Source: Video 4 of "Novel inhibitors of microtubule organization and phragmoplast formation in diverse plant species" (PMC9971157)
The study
The authors test how small compounds, including kinase inhibitors known from animal work, act on plant cell division. They use Arabidopsis zygotes, tobacco BY-2 suspension-cultured cells and other plants. PP2, known in animals as a Src tyrosine kinase inhibitor, is one of the compounds.

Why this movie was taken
To follow a kinesin and the microtubules together in dividing BY-2 cells, in the absence and presence of PP2 (used at 10 µM). The cells express Clover-PAKRP1 (Arabidopsis class II Kinesin-12, phragmoplast-associated kinesin-related protein 1; green fluorescent protein) and mScarlet-i-TUB8 (tubulin, marking microtubules; red fluorescent protein). The displayed colours appear to be green for PAKRP1 and magenta for microtubules, but the caption does not state this. Spinning-disk confocal, one image every 30 s. The printed clock is min:s from anaphase onset. Scale bar 10 µm. A title card, "Control cell (no compound)", opens the file; the PP2-treated cell presumably follows as a separate section with its own clock.

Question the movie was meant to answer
Where are PAKRP1 and the microtubules during division, and does either differ when PP2 is present?

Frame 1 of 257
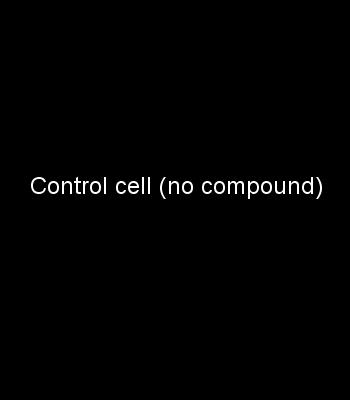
The system is a dividing tobacco BY-2 cell, which must separate its chromosomes and then build a new wall from the inside outward. In plant cells generally, the spindle forms without centrosomes, and after anaphase its remnants and newly nucleated microtubules become the phragmoplast: two opposed microtubule arrays whose plus ends face the midzone. Golgi-derived vesicles travel along them and fuse into the cell plate. The phragmoplast then expands toward the parental wall as microtubules are added at its leading edge and lost behind, where the plate has matured. PAKRP1, a class II Kinesin-12, is known from other work to concentrate at the phragmoplast midzone, where it and its relatives help keep the two arrays organised around a narrow plus-end zone.

Here mScarlet-i-TUB8 reports the microtubules and Clover-PAKRP1 reports the kinesin. The experiment asks whether PP2 alters either one's position or timing. PP2's plant target cannot be assumed from its animal one, since plants lack clear Src-family kinases, so any effect may act through another protein.

No cell is visible yet; the title card only establishes that the first sequence is the untreated control, the baseline for judging PP2. The cell's division stage is still unknown.

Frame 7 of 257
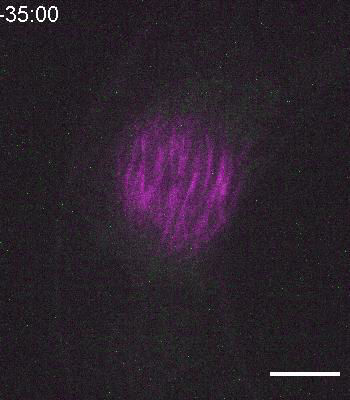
The control cell is already in mitosis, 35 min before anaphase, and has gathered its microtubules into a bipolar spindle. TUB8 marks bundles running side by side along one axis in a barrel about 18 µm wide and 20 µm long. The array does not narrow to sharp points, as expected for a plant spindle built without centrosomes. The thicker bundles are probably kinetochore fibres, and the stage is prometaphase or metaphase, but with the chromosomes unlabelled their alignment cannot be judged. The long wait before anaphase would fit chromosomes still attaching and the spindle checkpoint holding the cell back, though nothing here tests that.

PAKRP1 is not detectably concentrated on these bundles or at the spindle equator; at most there is a faint haze in the surrounding cytoplasm. The kinesin is therefore either scarce or mostly unbound, so dense microtubules alone do not recruit it visibly. It may need the overlapping plus ends, or a change in phosphorylation, that come after anaphase.

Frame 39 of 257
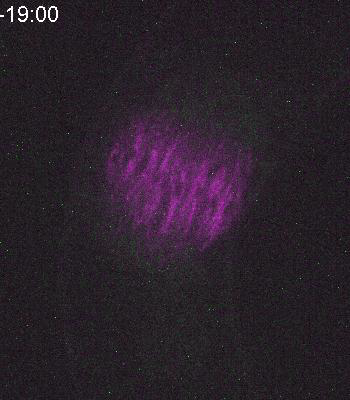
The control spindle holds its bipolar form for these 16 minutes while its microtubules keep rearranging, a steady state rather than a fixed scaffold. The TUB8 bundles stay roughly parallel, but their pattern differs from one time to the next. Tubulin turnover and sliding probably drive much of this, although bundles passing through the focal plane would look similar. Most of the change in shape comes early: by about -28:30 the array has widened across its equator by some 2-3 µm and shortened by 1-2 µm, and it then keeps those proportions. Its bundles tilt by another 10-15° by -21:00 and have begun to swing back by -19:00. Without a chromosome marker, spindle rotation, sideways spreading of the fibres and a changing optical section are hard to separate.

The halves have not separated and no midzone gap has opened, in keeping with a cell still before anaphase. PAKRP1 remains a faint cytoplasmic haze with no equatorial band, so even prolonged exposure to dense spindle microtubules does not visibly concentrate it. That strengthens the idea that its recruitment awaits a later change in the cell cycle or microtubule arrangement.

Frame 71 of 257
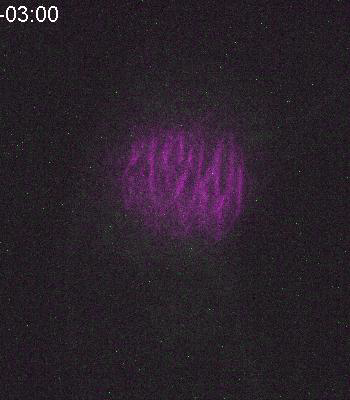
The control spindle stays bipolar and unseparated until 3 min before anaphase, while its bundles reorganise and swing back toward their earlier orientation. TUB8 bundles lean most at about -14:30 to -13:30, then become more upright and more evenly aligned by -3:00. The tilt therefore looks like reversible rocking rather than progress toward anaphase. The array's width fluctuates by 1-2 µm but stays broader than when the sequence began, and its length changes by no more than about 1 µm. Balanced microtubule growth, loss and motor forces could hold such a shape while letting it rock, though a shifting optical section could account for part of the change.

The more orderly bundles would suit a late-metaphase spindle, but chromosome alignment remains unseen. PAKRP1 still forms no equatorial band, only faint cytoplasmic haze, so nearness to anaphase does not by itself recruit it visibly. If a cell-cycle switch or new midzone structure controls its recruitment, it has not yet taken effect at -3:00.

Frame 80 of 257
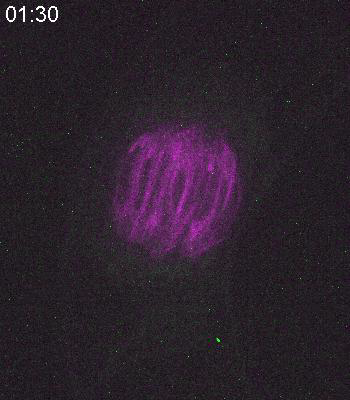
The control cell has entered anaphase, and its spindle is changing from a wobbling steady state into an elongating array with distinct polar and central regions. Up to the clock's zero the bundles only keep rearranging. By 1:00 the array is lengthening, from roughly 16-17 to 19 µm by 1:30, while narrowing a little from its width at onset. TUB8 gathers in dense patches toward both poles, probably kinetochore fibres shortening as they draw chromatids poleward. Long, separate bundles still span the middle with darker gaps between them, probably interzonal microtubules that persist or slide apart as the poles separate. The chromosomes are unlabelled, so their movement is inferred.

PAKRP1 still forms no central band at 1:30. Anaphase entry is therefore not immediately enough for visible recruitment; the kinesin may need further dephosphorylation or a tighter plus-end overlap. The bundles crossing the middle could supply the first phragmoplast microtubules, but no phragmoplast has formed yet.

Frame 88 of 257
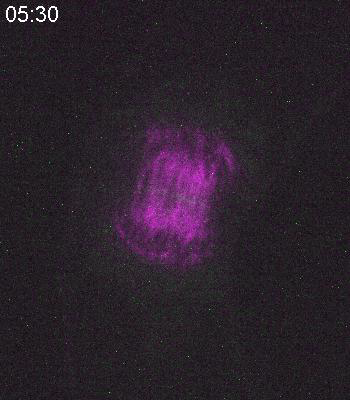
The control cell is turning its anaphase spindle into an early phragmoplast, and PAKRP1 has begun to reach the midzone. Until about 4:00 the array mainly lengthens slightly and narrows while long bundles still span its middle. Then, by 5:00, TUB8 rises sharply between the poles and fades toward them. By 5:30 a compact block about 11 µm wide and 12-13 µm long has formed, flanked by dimmer zones with curved spindle remnants outside. The separated chromatids probably lie in those zones, though they are unlabelled.

So rapid a central gain probably combines bundling of interzonal microtubules with new polymer; in other plant work, augmin and γ-tubulin drive such branching nucleation.

PAKRP1 shows a first, patchy trace at the middle at 4:30-5:00 and by 5:30 forms a thin, slightly broken line about 0.8 µm across that spans most of the block. It is sharply placed from the start, while TUB8 is only slightly reduced along the same plane. Its arrival as the two dense halves form supports recruitment by late-anaphase plus ends, perhaps with mitotic kinase activity falling. The thinness of the line means that the kinesin already finds a narrow zone before the two arrays look clearly separate.

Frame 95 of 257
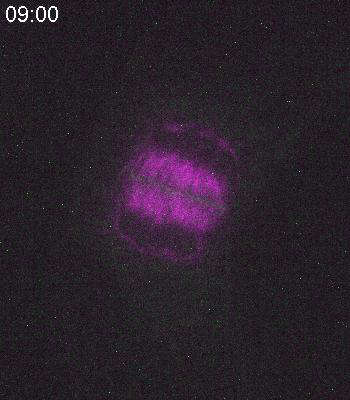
The control cell has organised its early phragmoplast into two opposed microtubule arrays and begun expanding it sideways, with PAKRP1 holding their shared midline. The PAKRP1 line becomes continuous by 6:00, is brightest at about 7:00, and keeps the same narrow width as it lengthens. TUB8 along that line falls from nearly a fifth to nearly a third below the flanking halves by 9:00, as expected if fewer microtubules cross a plus-end zone that is being cleared. PAKRP1 was narrow before this seam deepened. It and its partners may therefore help trim the overlap, but the kinesin could equally be following plus ends gathered by crosslinkers such as MAP65, which is known to be needed for PAKRP1 to stay at the midzone in Arabidopsis [PMC6747500].

The array shortens from about 12 to 9 µm along the spindle axis while the PAKRP1 line extends from about 9 to 15 µm, mostly after 6:30. Loss at the distal ends plus nucleation at the margins would do this. PAKRP1 dims along the line after 7:00, which could be spreading over a longer midline. The polar spindle remnants thin into faint outlines around TUB8-poor zones, probably where daughter nuclei are re-forming. A cell plate is probably starting at the midline, but membrane is unlabelled.

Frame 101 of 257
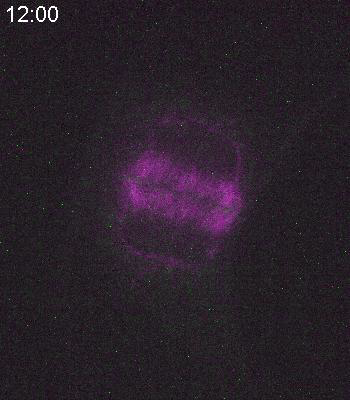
The control cell's phragmoplast is shifting from a solid block toward a ring, losing first the kinesin and then the microtubules in its centre while its margins push outward. PAKRP1 marks the midline to about 10:30, reaching the array's edges, then becomes hard to detect in the centre by 11:00, with only faint spots left near the margins. TUB8 in the arrays has by then fallen only about a fifth. It drops faster afterwards, leaving the strongest signal at the two edges by 12:00. PAKRP1 therefore does not simply leave with the bulk polymer; it may be released as central plus ends stop overlapping, before those microtubules depolymerise. In Arabidopsis roots this kinesin is likewise enriched at the leading edge rather than the lagging one [PMC13323771]. Its signal is weak, so some could remain below detection.

Meanwhile the array widens from about 15 to 17 µm and its central part thins from roughly 9 to 8 µm along the spindle axis. Bleaching or focus drift could dim the whole array, but would not readily leave the edges bright. Central depolymerisation probably follows cell-plate maturation and frees tubulin for nucleation at the margins.

The TUB8-poor polar zones enlarge and round up within thin microtubule outlines, consistent with growing daughter nuclei. A strand beside one zone now meets the phragmoplast margin.

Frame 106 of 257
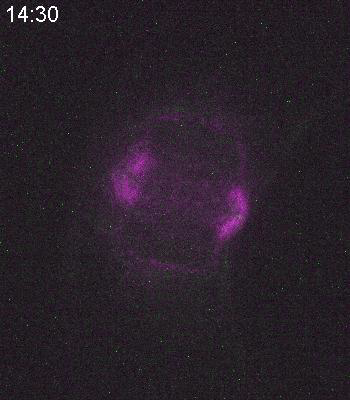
The control cell has completed the change from a solid phragmoplast to a ring, seen here in optical section as two separate microtubule clusters moving apart. TUB8 drains steadily from the centre between 12:00 and 14:00, leaving only a diffuse haze, while the array's span grows from about 17 to 20 µm, or roughly 0.5 µm/min at each margin. The margins stay bright, so bleaching alone cannot explain the loss. Depolymerisation behind and nucleation ahead, rather than transport of intact microtubules, probably advance the ring and direct vesicle delivery to the growing plate edge, although neither membrane nor polymer turnover is visible.

Each cluster keeps two opposed halves, angled inward on either side of a TUB8-poorer midline, perhaps because their minus ends fan around the daughter nuclei. Faint PAKRP1 remains at that midline, clearest around 14:00, and is not detectable in the cleared centre. This supports its association with active plus-end zones, though the weak signal cannot exclude some kinesin left behind.

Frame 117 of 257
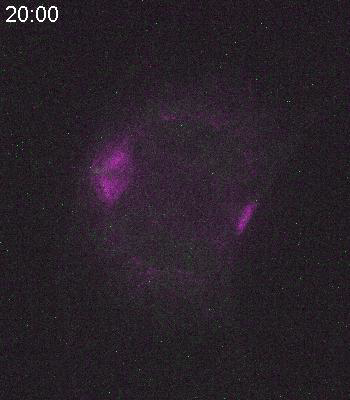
The control cell's ring phragmoplast is now advancing unequally: one margin keeps growing outward while the other nearly stalls and shrinks. The two-halved cluster moves steadily at about 0.5 µm/min, so the array's span reaches roughly 23-24 µm. The opposite cluster's outer edge shifts less than 1 µm, but its inner edge keeps retreating. It straightens into a thin rod by 18:00-19:00, then shortens and dims.

Leading-edge nucleation has therefore probably slowed there while trailing depolymerisation continues, as expected if that side has reached the parental cortex and its plate edge is attaching. The wall and plate are unlabelled, however, and a tilted ring leaving the focal plane could contribute. Plates reaching one side first are known in other vacuolated plant cells.

PAKRP1 sits at the outer midline of the advancing cluster, clearest at 15:30-17:30 and fainter by 20:00. A weaker spot, roughly half as strong, persists at the middle of the stalled rod until about 19:00, so a stalled margin keeps some kinesin while its microtubules remain. PAKRP1 also gathers in the two TUB8-poor zones: by about 17:00 it is stronger there than in the cytoplasm between or beyond them. This supports their identity as daughter nuclei and suggests that unbound kinesin is already being imported.

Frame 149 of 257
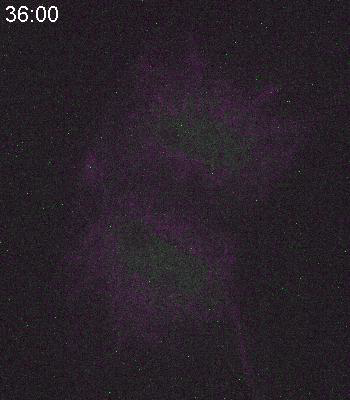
The control cell finishes its phragmoplast one side at a time and returns toward interphase. The stalled side's rod fades after 22:00 and is gone by 23:30. The other cluster advances only another 1.5-2 µm, stops by about 25:00, and compacts into a bright, two-halved block. It then shortens from both ends and is nearly gone by 36:00. Its stall before disassembly strengthens the reading that each side dismantles after its plate edge reaches the cortex, although membrane and wall remain unlabelled.

PAKRP1 is strongest at this cluster's midline at about 25:30-27:00, just after the margin stops. By 30:00 it has lost about three-quarters of its contrast, while TUB8 is still at about three-quarters of its own peak; only a faint spot remains at 31:00-32:00. The kinesin probably leaves as the plus-end zone stops growing, before the bulk polymer goes, as it did earlier in the phragmoplast's centre. Meanwhile nuclear PAKRP1 rises further until about 28:30-30:00. The rise begins while the midline is still bright, so released kinesin cannot be the only source.

TUB8 haze and thin strands now spread around both nuclei, probably an interphase array re-forming.

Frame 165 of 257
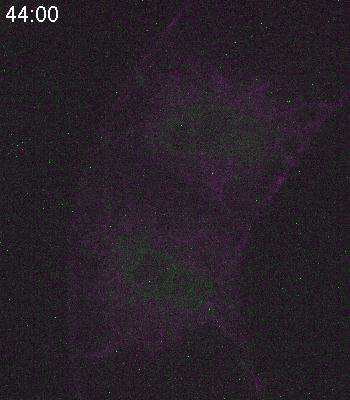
The two daughter cells are now rebuilding interphase microtubule arrays after the last phragmoplast remnant disperses. By about 37:30 no compact TUB8 block remains, and TUB8 persists as haze and shifting strands around both nuclei. From 37:30-40:00 thin TUB8 lines become clearer along the cell margins, and by 44:00 one flank is well outlined and carries a brighter patch. This is probably cortical array recovery. In BY-2 cells, microtubules are known to extend from the nuclear surface to the cortex at the M/G1 transition, but outward growth is not resolved here, and focus drift could also bring the cortex into view.

PAKRP1 remains diffusely nuclear and does not return to the division plane, so its midzone localisation ends with the phragmoplast. Its nuclear signal becomes patchier, with a darker interior clearest from 42:30. These areas are probably nucleoli excluding the kinesin, although darker patches were already hinted at by 36:00. Retention in the nucleus could keep PAKRP1 away from interphase microtubules.

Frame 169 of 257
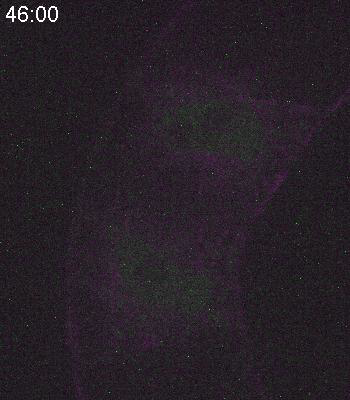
The control daughter cells continue their return to interphase, with little change over these two minutes. TUB8 remains dim around both nuclei. The broad strand that hung from one nucleus toward the division plane is no longer distinct, while TUB8 now traces that nucleus's edge more closely, so perinuclear microtubules are probably still rearranging. The bright cortical patch stays in place and looks more like a straight bundle, and TUB8 also marks the opposite flank. Persistence at both margins favours cortical array recovery, though focus could still contribute.

PAKRP1 stays within both nuclei, around rounded darker areas that each nucleus keeps in nearly the same place throughout. Dark regions that stay put in both sisters fit nucleoli that exclude the kinesin better than noise, but neither they nor the nuclear envelope are labelled. No PAKRP1 appears on cortical microtubules or at the division plane, so its control cycle appears complete: diffuse, midzone, then nuclear.

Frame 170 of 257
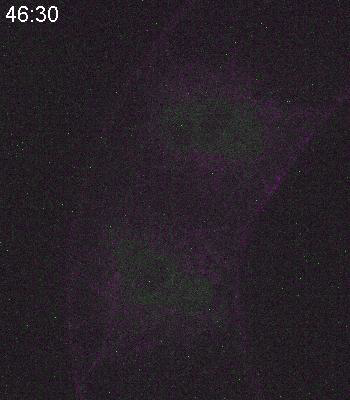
The control daughter cells do not visibly change state in these 30 s. PAKRP1 stays inside both nuclei, around the same rounded darker areas, and has not returned to the division plane or the cortex, so the end state described at 46:00 is holding.

TUB8 still surrounds the nuclei and lines both flanks. The bundle on the slanting flank looks somewhat longer and more continuous, but a difference this small between neighbouring frames could be noise or focus, so it is not evidence of cortical microtubule growth over this interval.

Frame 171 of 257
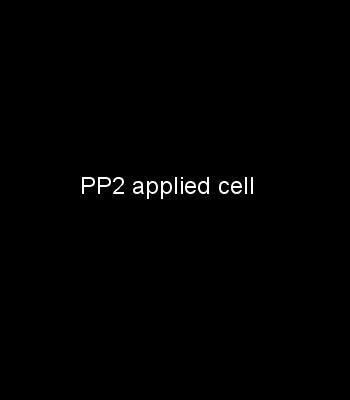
The movie now moves to a different BY-2 cell, one given PP2, so the disappearance of the daughter nuclei and microtubules is a change of section and not a biological event. No treated cell is visible yet, and its division stage is unknown.

The control sets the comparison: PAKRP1 stayed off the spindle, formed a thin midzone line by 5:30 after a first trace about 5 min after anaphase onset, followed the expanding plus-end zone, left the centre before the bulk of the microtubules did, and gathered in the nuclei from about 17:00, well before the last phragmoplast remnant dispersed at about 36-37 min. If PP2 acts on kinesin recruitment, PAKRP1 should be late, broad or missing at a midzone that still forms. If it acts on microtubule turnover or nucleation, PAKRP1 could localise normally while the phragmoplast expands slowly or clears its centre late. A spindle target would instead alter the stages before anaphase. With one cell per condition, small timing differences could be ordinary variation, especially as the control's two sides finished several minutes apart.

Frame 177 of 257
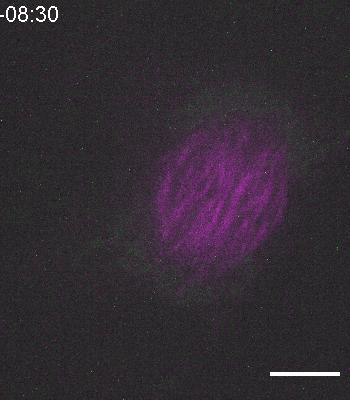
The PP2-treated cell has assembled a bipolar mitotic spindle, so the compound has not prevented its microtubules from forming or aligning by 8.5 min before anaphase. TUB8 marks roughly parallel, slightly curved bundles in a broad barrel, about 18 µm wide and 22-24 µm long, without sharp poles. It resembles the control's pre-anaphase spindle, though perhaps slightly longer; cell size or optical section could explain that. The bundles span the equator without a midzone gap, and the thicker ones are probably kinetochore fibres, but chromosome alignment is unseen.

PAKRP1 is only a faint haze, most noticeable in the cytoplasm beyond the spindle ends, with no equatorial band. PP2 therefore does not cause visible premature recruitment here. Nothing yet points to a gross spindle defect, although subtle changes in turnover cannot be judged from one moment, and when PP2 was added relative to spindle assembly is unknown. The clock's zero implies that this cell will reach anaphase, so the informative comparison lies in its phragmoplast.

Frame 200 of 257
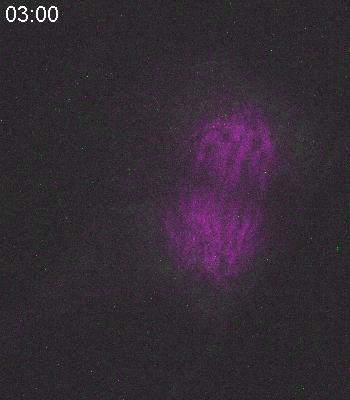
The PP2-treated cell has entered anaphase and is separating its spindle into two half-arrays, so the compound has not blocked the metaphase-to-anaphase switch or gross spindle elongation here. Until -1:00 the TUB8 bundles only rearrange within the same broad barrel. By 1:00 they are straighter and more parallel, running almost pole to pole. Between 1:00 and 3:00 the array lengthens to about 26 µm and narrows, while TUB8 concentrates in two halves with a dimmer midzone about 2 µm wide. Shortening kinetochore fibres probably account for much of this, with interzonal microtubules sliding apart or being lost, though chromatids are unlabelled.

Thin bundles still cross the gap. It looks more distinct than the control's midzone at 1:30, but a difference in optical section or individual cell could explain that. PAKRP1 forms no midzone band at 3:00. The control showed none until about 5:00, so this is not yet a delay; the test is whether bridging microtubules multiply and recruit the kinesin next.

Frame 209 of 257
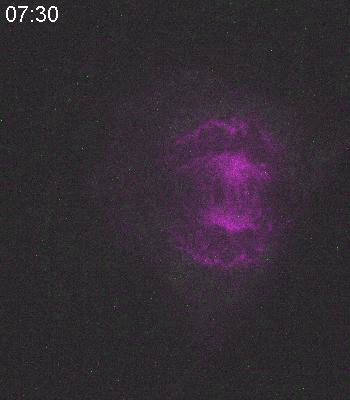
The PP2-treated cell is gathering its late-anaphase microtubules into two dense half-arrays, but so far they remain apart and have not become a compact phragmoplast with PAKRP1 at its midline. By 4:30 the last thick interzonal bundles thin out. From 5:30 TUB8 brightens on the midzone-facing side of each TUB8-poor zone, probably beside the unlabelled chromatids, while thin spindle remnants persist poleward. So microtubules are still being made or gathered there, and gross polymer formation is not blocked. The two bands stay about 8 µm apart from 5:30 to 7:30, joined by faint parallel bundles that slowly strengthen.

The control had a dense central block crossed by a thin PAKRP1 line by 5:30. Here no PAKRP1 band is detectable. The kinesin remains a cytoplasmic haze, strongest beyond the poles and around the half-arrays, so it is present but not loaded, the first clear departure. PP2 may hinder plus-end growth or crosslinking, leaving PAKRP1 little overlap to bind, or prevent PAKRP1 itself from loading and so weaken the midzone. In Arabidopsis the crosslinker MAP65-3 is needed to hold PAKRP1 at the midzone [PMC6747500], so either order is plausible. These frames cannot say which comes first, and delay in this single cell remains possible.

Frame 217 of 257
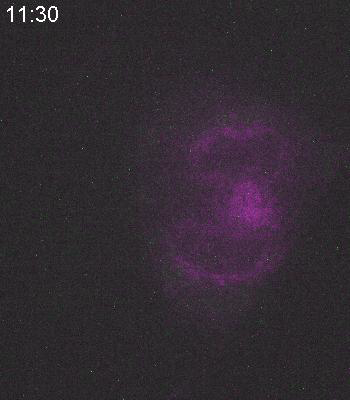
The PP2-treated cell does bring microtubules into its midzone, but they collapse into a small, lopsided mass rather than an expanding, two-halved phragmoplast. TUB8 fills the gap from about 8:00, and the two bands merge into one mass by about 10:30, so my earlier suggestion that PP2 might stop microtubules reaching the middle now looks less likely. The mass shortens along the spindle axis from about 11 to 7-8 µm and shifts by roughly 2 µm toward one side. It never widens, staying about 7-9 µm across to 11:30, when the control spanned roughly 16-17 µm. No narrow TUB8-poor midline separates two halves, and no PAKRP1 line appears even at 8:00-10:00, when the control's was visible.

Opposed arrays are probably interpenetrating or losing polymer without a focused plus-end zone. Missing PAKRP1 could cause that or follow from it. Dimming and a tilted or drifting focal plane could exaggerate the asymmetry.

Meanwhile the TUB8-poor zones enlarge within rounded microtubule outlines, so the daughter nuclei are probably re-forming despite the abnormal phragmoplast. PAKRP1 is no stronger inside these zones than in the surrounding cytoplasm.

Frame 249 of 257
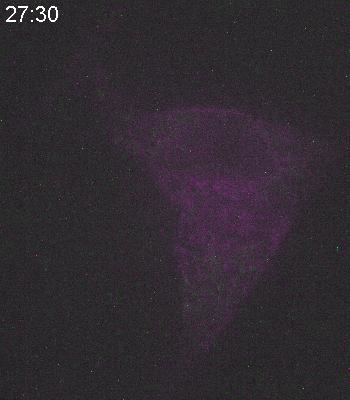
The PP2-treated cell dismantles its lopsided phragmoplast without ever expanding it, then moves toward an interphase-like state. The midzone TUB8 mass shrinks and dims by 14:00 and is no longer compact by 17:00, whereas the control's ring was still advancing then and persisted to about 36 min. No paired clusters move outward, so this is premature loss rather than slow expansion. Leaving the focal plane could hide some polymer, but no remnant reappears. PAKRP1 never forms a visible midline, so the array probably lacked the stable plus-end zone that sustains growth at its margin.

Disassembly still releases tubulin into a diffuse or finely textured TUB8 pool. Microtubules outline both presumed nuclei through about 18:00, and both zones can still be seen at 21:00. By 24:00 only one stays distinct and the other's place fills with haze, perhaps because that nucleus moved out of focus. The cytoplasm narrows into tapering strands by 25:00-27:30.

PAKRP1 stays in the cytoplasm. It rims the presumed nuclei rather than filling them, and later collects in grainy patches toward the tapering end of the cytoplasm. The control's nuclei were already enriched by about 17:00, so nuclear accumulation is missing or much delayed here. A cell plate probably could not be completed, but without a membrane marker failed cytokinesis remains an inference.

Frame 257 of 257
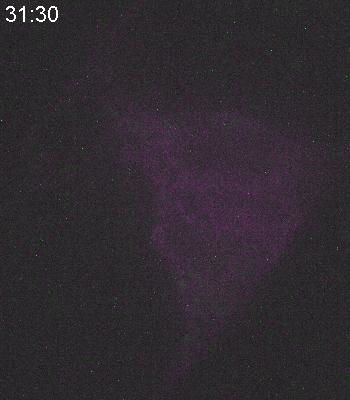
The PP2-treated cell ends without rebuilding a phragmoplast, and its remaining microtubule signal spreads out and fades. The denser TUB8 band beside the persistent TUB8-poor zone disperses mainly between 28:00 and 30:00. Bleaching or focus drift could cause much of this, but perinuclear microtubules may also be rearranging. From about 29:30-30:00 the neighbouring cytoplasm bulges outward on one flank around a second rounded, TUB8-poor area, whose edge is outlined by 30:30-31:00. This is probably the second nucleus returning to the optical section, which supports my earlier guess that it had left focus. Two presumed nuclei thus end close together, with TUB8 filling the space between them; the control's sisters had a TUB8-poor gap there by 35:00. That fits a cell left undivided with two nuclei, but no membrane or wall is labelled.

PAKRP1 shows neither a midline nor nuclear accumulation and remains a grainy cytoplasmic haze; the control was still holding a phragmoplast cluster at 31:30. In this cell, then, PP2 left the spindle and anaphase broadly intact but was followed by missing midzone PAKRP1 and early phragmoplast collapse. Whether kinesin loss caused the collapse, and whether cytokinesis failed, remains unresolved.

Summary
A dividing BY-2 cell separates its chromosomes on a spindle, then converts interzonal microtubules into a phragmoplast, two opposed arrays that guide wall building. The control's TUB8-labelled spindle stayed bipolar but kept rearranging from -35:00 to anaphase, with PAKRP1 only a cytoplasmic haze. Microtubules filled the midzone by 5:00-5:30, and PAKRP1 formed a thin midline, about 0.8 µm across, by 5:30. The phragmoplast then widened. PAKRP1 left its centre by 11:00, ahead of most central microtubules, and the array became a ring. One side was gone by 23:30, the other nearly so by 36:00. PAKRP1 was enriched in the presumed daughter nuclei from about 17:00.

The PP2-treated cell had a bipolar spindle at -8:30 and entered anaphase. Its two half-arrays stayed about 8 µm apart until 7:30. Microtubules then filled the gap and merged into one lopsided mass by 10:30, which shrank and was no longer compact by 17:00. No PAKRP1 midline or nuclear enrichment was detected. At 31:30 two presumed nuclei lay close together amid diffuse TUB8. Central overlap probably failed to stabilise; cell-plate failure is inferred.

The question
The movie answers this partly. In the control, TUB8 marks the spindle (frames 7-80), phragmoplast (88-149) and interphase-like arrays (165-170). PAKRP1 is diffuse before anaphase, forms the phragmoplast midline (88-98), follows its expanding edge (101-141) and gathers in the nuclei (from about 111 to 170).

With PP2, the spindle and anaphase look broadly normal (177-200), but midzone PAKRP1 is undetectable and the phragmoplast collapses without expanding (209-249). PAKRP1 stays cytoplasmic to the end. Both distributions therefore differ from the control after anaphase. The study's Video 5 shows the same contrast for the related kinesin PAKRP1L, with a thin midline by 5:00 in its control and none with PP2. With one cell per condition here, the movie cannot show how reproducible this is, whether kinesin loss or microtubule disorganisation comes first, or which protein PP2 targets. In Arabidopsis, midzone PAKRP1 depends on MAP65-3, and losing PAKRP1 and PAKRP1L together spares somatic division [PMC6747500], so loss of this kinesin alone may not explain the collapse.

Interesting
1. The control's PAKRP1 builds up in both presumed nuclei from about 17:00, while its midline is still bright (frames 111-149). Import may keep unbound kinesin off interphase microtubules. I am fairly confident of the accumulation, not its role. A nuclear marker, photoconversion of midline PAKRP1 and import-signal mutants would test it.

2. PAKRP1 leaves before TUB8 twice in the control: in the phragmoplast's centre by 11:00, and in the last cluster, where it has lost about three-quarters of its contrast by 30:00. Kinesin release may mark or trigger the end of plus-end growth. Confidence is moderate, because the signal is weak. EB1 imaging and PAKRP1 photobleaching recovery could order these events.

3. The PP2-treated cell's presumed nuclei enlarge as its phragmoplast collapses (frames 209-217), yet PAKRP1 stays outside them, rimming them and collecting in the cytoplasm (217-257). PP2 may affect both midzone loading and import, or this cell may be delayed or partly out of focus. Confidence is moderate that nuclear PAKRP1 is missing and low on why. Volumetric imaging of many cells, PAKRP1 quantification, a nuclear marker and PP2 washout would separate these.

